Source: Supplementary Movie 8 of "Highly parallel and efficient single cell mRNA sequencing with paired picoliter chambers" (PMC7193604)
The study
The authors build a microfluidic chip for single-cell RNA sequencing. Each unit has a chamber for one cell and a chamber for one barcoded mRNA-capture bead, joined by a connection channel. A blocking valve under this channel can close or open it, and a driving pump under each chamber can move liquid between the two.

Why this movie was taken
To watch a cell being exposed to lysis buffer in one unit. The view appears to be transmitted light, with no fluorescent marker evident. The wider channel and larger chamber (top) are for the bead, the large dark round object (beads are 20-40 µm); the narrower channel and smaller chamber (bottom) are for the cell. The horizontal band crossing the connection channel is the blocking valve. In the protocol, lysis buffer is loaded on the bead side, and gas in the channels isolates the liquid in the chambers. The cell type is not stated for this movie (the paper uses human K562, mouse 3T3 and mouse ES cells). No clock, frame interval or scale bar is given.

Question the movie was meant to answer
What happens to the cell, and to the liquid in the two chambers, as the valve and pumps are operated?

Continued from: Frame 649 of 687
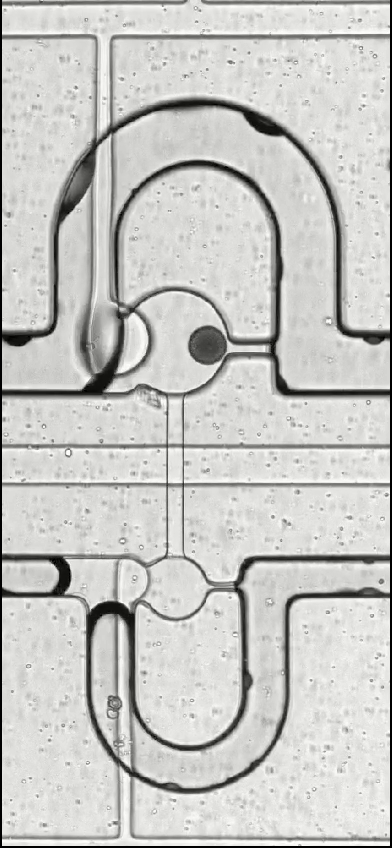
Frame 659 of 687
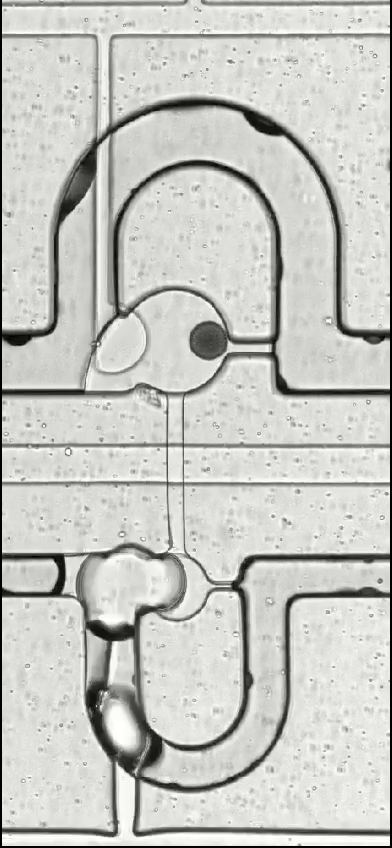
The cell-side contents are now driven hard toward the bead, so any mRNA released by lysis would be carried to its capture surface. First the bead-side pump finishes relaxing: its swollen supply line subsides by frame 656 while the cell chamber's gas fronts hold almost still. By frame 659 the cell-side pump has ballooned across most of the cell chamber, and its supply line bulges where it crosses the gas loop. The bead chamber's meniscus thins and moves outward, and the bead shifts slightly away from the connection channel, as incoming flow would push it. The loop's gas front also yields, so part of the stroke is not delivered to the bead.

Before this push the trap holds no cell. Since the cell was seen to fade gradually in place, the liquid now being driven probably carries its dissolved contents. The small round bodies in the gas loop have sat at the same spot since the start of the movie, so they are not this cell; they may be other cells or debris left from loading.

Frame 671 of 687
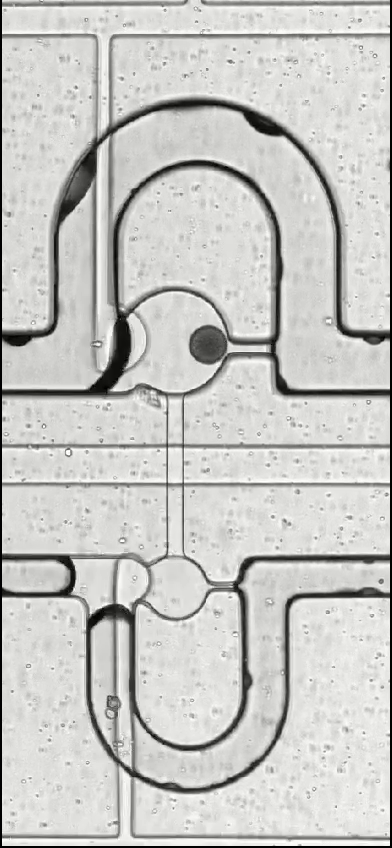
The cell-side pump now recoils, so liquid that had just been pushed past the bead is drawn back into the cell chamber, probably as a mixture of lysis buffer and former cell contents. The pump holds its full bulge until about frame 663. The pressure then seems to ease slightly: the swelling in its supply line shrinks a little and the bead chamber's meniscus darkens, although the main dome barely changes through frame 669. By frame 671 the dome has collapsed flat. The bead meniscus is thick and pulled inward over its own pump, and both cell-side gas fronts have moved back toward the cell chamber, so both the bead chamber and the gas-side liquid refill the space.

With the membrane flat, the trap is clear and holds no recognizable cell or remnant, which fits lysis having run to completion after the gradual fading seen earlier. The small round bodies in the gas loop reappear where they have been throughout, so they are probably stuck there. The bead moves back toward its earlier place beside the trap, where it could still capture released mRNA.

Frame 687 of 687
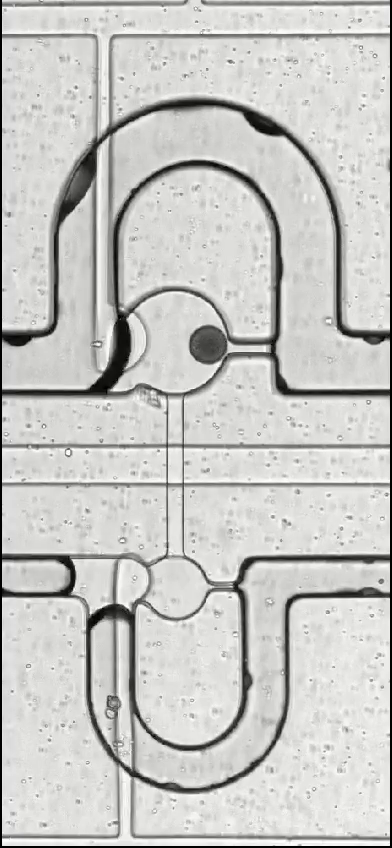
The two chambers do not visibly change through the end of the movie. Both pumps stay flat, and the bead chamber's thick, inward-set meniscus and both cell-side gas fronts hold their positions. The recoil was therefore essentially complete by frame 671, and capillary forces now hold the liquid steady, with no visible leak or drift over this short rest. The bead side keeps its inward meniscus and the cell side its enlarged liquid body, so the net transfer toward the cell inferred earlier appears to persist.

Without flow, any released mRNA would reach the bead's capture oligos mainly by diffusion, and the bead remains beside its trap to bind it. No cell reappears at the cell trap, so its absence was not a brief effect of pumping. Lysis by the delivered detergent is the best explanation, because the cell lost its contrast step by step while staying in place; membrane rupture itself was not seen and no stain reports it. The round bodies in the gas loop stay fixed and unidentified.

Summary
The chip keeps one cell's liquid apart from the lysis buffer and mRNA-capture bead, then joins them on demand. The cell starts intact and refractile in its trap (frame 1). The valve's contact patch shrinks by frame 29 and is gone by about frame 51, probably opening the connection channel. Small alternating strokes from about frame 83 show that the chambers are connected, and from frame 115 the cell-side pump makes full strokes, each followed by a recoil that can bring back a little detergent. The cell keeps its full contrast through about frame 303. It then fades in place, to half its contrast by about frame 330, under a third by frame 391 and about an eighth by frame 477. From frame 447 the bead-side pump also drives buffer toward the cell, strongly at frames 453, 493 and 631. A pale remnant lasts to about frame 610 and is gone by frame 649. The cell's liquid merges with a residual drop in the gas channel between frames 493 and 495. Everything is still from frame 671 to 687, with the bead beside its trap.

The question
The movie answers most of it. The liquid response is clear: pump strokes on one side move the gas-liquid boundary on the other (frames 99, 115, 271 and 631), so the chambers exchange liquid once the valve opens. Some of each push yields toward the gas. The bead chamber's resting meniscus moves inward and the cell side ends with a larger liquid body (frame 687). The cell lyses gradually: its dark edge weakens first (frames 305 to 337), a granular remnant then pales without swelling or bursting (frames 391 to 563), and the last trace breaks up by about frame 620. The trap walls keep their contrast throughout, and the cell stays at the trap mouth while it fades, so loss of contents explains this better than focus or escape. Detergent is unlabelled, so its arrival is inferred. mRNA release and capture cannot be seen.

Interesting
First, the cell resists many strokes and then loses half its contrast within about 30 frames, mostly while the pumps rest. Detergent may have to build up to a threshold in the sheltered trap before the membrane fails. In the authors' dye movie of this chip (Supplementary Movie 7), dye left to diffuse stays on the bead side, whereas pumping brings it into the cell chamber, so the strokes are probably needed for delivery. Confidence is moderate. A fluorescent tracer in the buffer with calcein and propidium iodide in the cell would time delivery, leakage and DNA access.

Second, lysis has a fast and a slow phase. The edge and much of the contrast go first, and a pale core, slightly narrower than the cell, persists for nearly 300 frames more. Mild detergent mixtures can remove cytoplasm and leave nuclei intact (PMC12697769), so the core could be the nucleus or a cytoskeletal remnant, and its later loss could add nuclear RNA to the lysate. Confidence is low. A DNA stain and the intronic read fraction would test this.

Third, the cell's liquid merges with a residual drop in the gas channel after touching it repeatedly from frame 115 on. Transcripts could be lost there, or ambient RNA picked up. The round bodies in the gas loop were there at frame 1, so they are not the lysed cell, but if they are stray cells they could add RNA should the liquid reach them. Confidence is high for the merging but low for its effect. Mixed human-mouse loading would measure contamination.

